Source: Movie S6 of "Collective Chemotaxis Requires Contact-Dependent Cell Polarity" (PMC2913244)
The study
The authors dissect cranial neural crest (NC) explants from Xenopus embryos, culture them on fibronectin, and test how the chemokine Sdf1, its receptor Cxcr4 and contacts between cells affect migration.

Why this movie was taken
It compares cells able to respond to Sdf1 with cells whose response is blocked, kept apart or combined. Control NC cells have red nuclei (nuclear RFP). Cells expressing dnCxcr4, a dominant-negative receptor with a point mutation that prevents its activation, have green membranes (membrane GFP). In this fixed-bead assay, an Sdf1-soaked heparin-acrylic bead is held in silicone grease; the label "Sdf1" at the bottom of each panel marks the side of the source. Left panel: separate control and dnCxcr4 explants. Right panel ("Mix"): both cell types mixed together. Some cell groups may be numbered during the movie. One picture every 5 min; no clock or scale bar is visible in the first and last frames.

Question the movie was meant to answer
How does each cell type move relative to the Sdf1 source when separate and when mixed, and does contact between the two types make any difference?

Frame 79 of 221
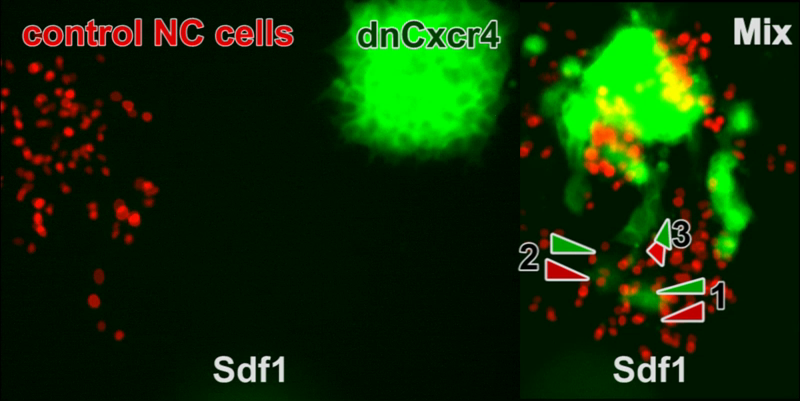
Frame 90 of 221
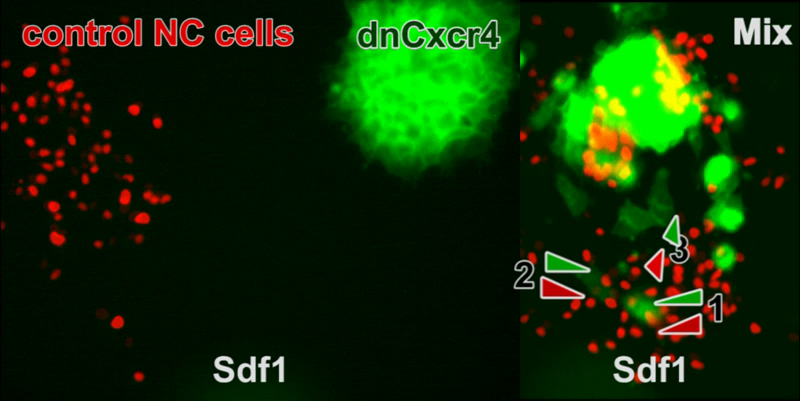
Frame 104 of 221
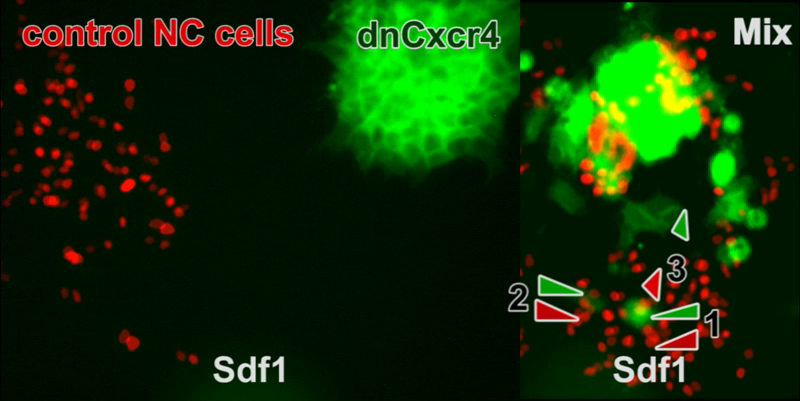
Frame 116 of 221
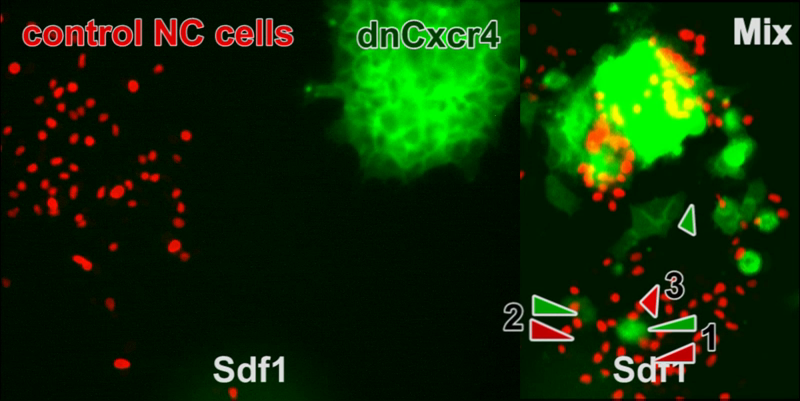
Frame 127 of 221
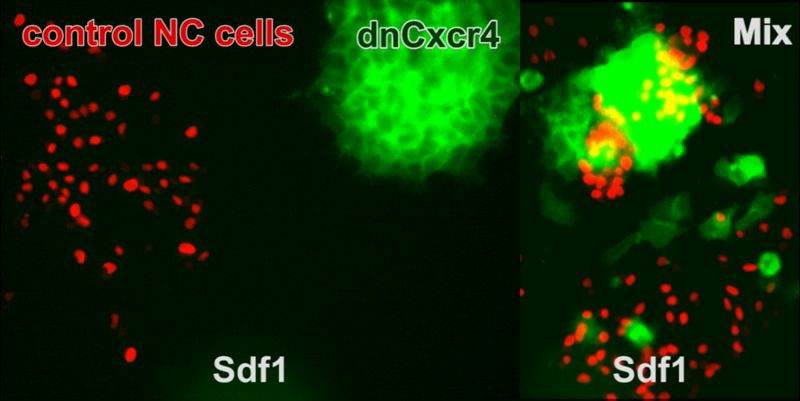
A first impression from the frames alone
Two separate mixed groups sort into adjoining control and dnCxcr4 halves. Seen: control nuclei on the Sdf1-facing flank of the clump form a ring around a dnCxcr4 core (about frames 82-139). The core dims (144-151) and the ring closes into a dense, nearly control-only mass beside the clump (158-221). Near the source, control nuclei also bunch against one side of the bright blocked patch (144-221), while nearby control cells stay dispersed. Established: cells sort when their cohesion or cortical tension differs. Inference: Cxcr4 activity may set adhesion or tension as well as direction, so blocked and competent cells may separate even while contact guides some of them. Incomplete initial mixing and stacking of cells remain alternatives.

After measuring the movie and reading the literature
Cell ring closes, but overall sorting not shown
In the one mixed culture shown, a ring of normal neural crest cells beside a mass of signal-blind cells closes into a dense plug, but that group was already compact early on, and meanwhile other normal cells came to overlap more of the signal-blind mass, so this movie does not show the two cell types sorting apart overall.

What would decide this is missing: a mix of two control labels, a mix without Sdf1, depth imaging and an adhesion or tension measurement. None can be run on these files. Everything below concerns one mixed aggregate in one movie; the paper states 20 mixes, but the others are not shown.

The first reader saw control neural crest cells ring a core of blocked (dnCxcr4) cells, close into a nearly pure control mass, and suggested that Cxcr4 activity alters adhesion or tension so that the two types sort.

The ring is real in that one aggregate. Control nuclei encircle a green core at about frames 76-142, which then dims and closes over about two raw images. The file is cross-faded about five-fold, so it holds about 45 raw images and probably about 220 minutes (inference supported by Fig 3). The 'new' control mass is not new: the group is compact by frames 20-40, with similar red area at frames 36 and 220. Its green content falls to a minimum near frames 180-188 and then partly recovers.

In the main clump the movie shows the opposite of separation, in projection. With the ring's mass excluded and raw images only, red signal over the clump rises from about 0.17 to 0.45 between frames 116 and 221, and area far from red falls from 0.42 to 0.08. Part of this is clump shrinkage, but red area still roughly doubles. Three measurements temper this reading: the segregation index recovers partly after frame 171, discrete nuclei peak near frame 191 and then drop, and red blur grows. The control cells may lie inside, above or below the clump, and envelopment would itself be a form of sorting.

Near the source, only 1-6 nuclei are within reach of the patch. They lie to one side at frames 171-186, but on both sides at 221, next to a second green group.

In Movie S10, one pair of control explants also keeps separate halves. Adjoining halves thus need no Cxcr4 difference, although these explants began apart.

The paper reports directional rescue only. Fig 3H shows the ring without comment; Fig S3H,I use a control/dnCxcr4 mosaic but plot protrusion duration. The nearest paper opened, PMC3272547, scores sorting in reaggregated neural crest after 24 h: control labels mix and N-cadherin morphants segregate. The passages read do not test dnCxcr4.

Conclusion: a local ring and compaction are seen; an uneven start is the likeliest cause (inferred). Cxcr4-dependent sorting is neither supported nor excluded.

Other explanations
(1) Cxcr4-dependent adhesion or tension sorting, including envelopment of blocked cells by control cells, about 12%. For: tightened red group, adjoining halves, late partial rise of the index. Against: red-green overlap in projection rises; the compact group is not new; control nuclei near the source remain dispersed. Envelopment would itself be a form of sorting and would give red over green; without z it is not excluded.
(2) Rounding of a small control-cell bud around a few blocked cells, as in any neural crest aggregate, about 15% as sole cause. For: ring geometry and fast closure. Needs a control/control mix; none available.
(3) Focus or display effect alone, about 8%. For: fast loss of core green, cross-fading, clipping, increasing red blur. Against: the ring lasts about 13 raw images, and other nuclei stay sharp.
(4) Co-attraction through C3a (PMC3272547) may aid compaction, but acts on neural crest generally and does not predict separation by Cxcr4; untested here.

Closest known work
PMC2913244 (opened; source): same movie, ring visible in Fig 3H, arrangement not analysed. PMC3272547 (opened in passages), the nearest: dissociated and reaggregated Xenopus neural crest scored after 24 h; two control labels mix, N-cadherin morphants sort out, C3aR morphants do not. Same cells and the right test; dnCxcr4 is not tested in the passages read. PMC6176946 (opened in passages): Cxcr4 signalling promotes clustering of human stem-cell-derived sensory neurons, without large changes in adhesion transcripts; no mosaic sorting. PMC4448751 (not opened, abstract only): enteric neural crest cells and neurons, core/shell arrangement. Left as new: only the description of one ring and of control cells overlapping one blocked clump; no mechanism.

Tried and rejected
Ring hole-area detection gave intermittent zeros because the ring is often broken; replaced by core tracking and fixed spots. Peak counts under-count dense red masses. The concern that the southwest mass alone drove the clump result was tested by excluding it: the trend remained. Clump shrinkage explains part of the rise in red fraction, not all. A red gain change is unlikely as the cause: upper-panel red area and the brightness of nuclei outside the clump stayed roughly level, but blur from out-of-focus red is not excluded. My earlier statement that the core vanished in one raw step was too strong; it took about two. Reading 221 frames as 18 h was rejected. The near-source density ratio (0.5-5.4) rests on 1-6 nuclei. Literature search covered openly licensed PMC only.

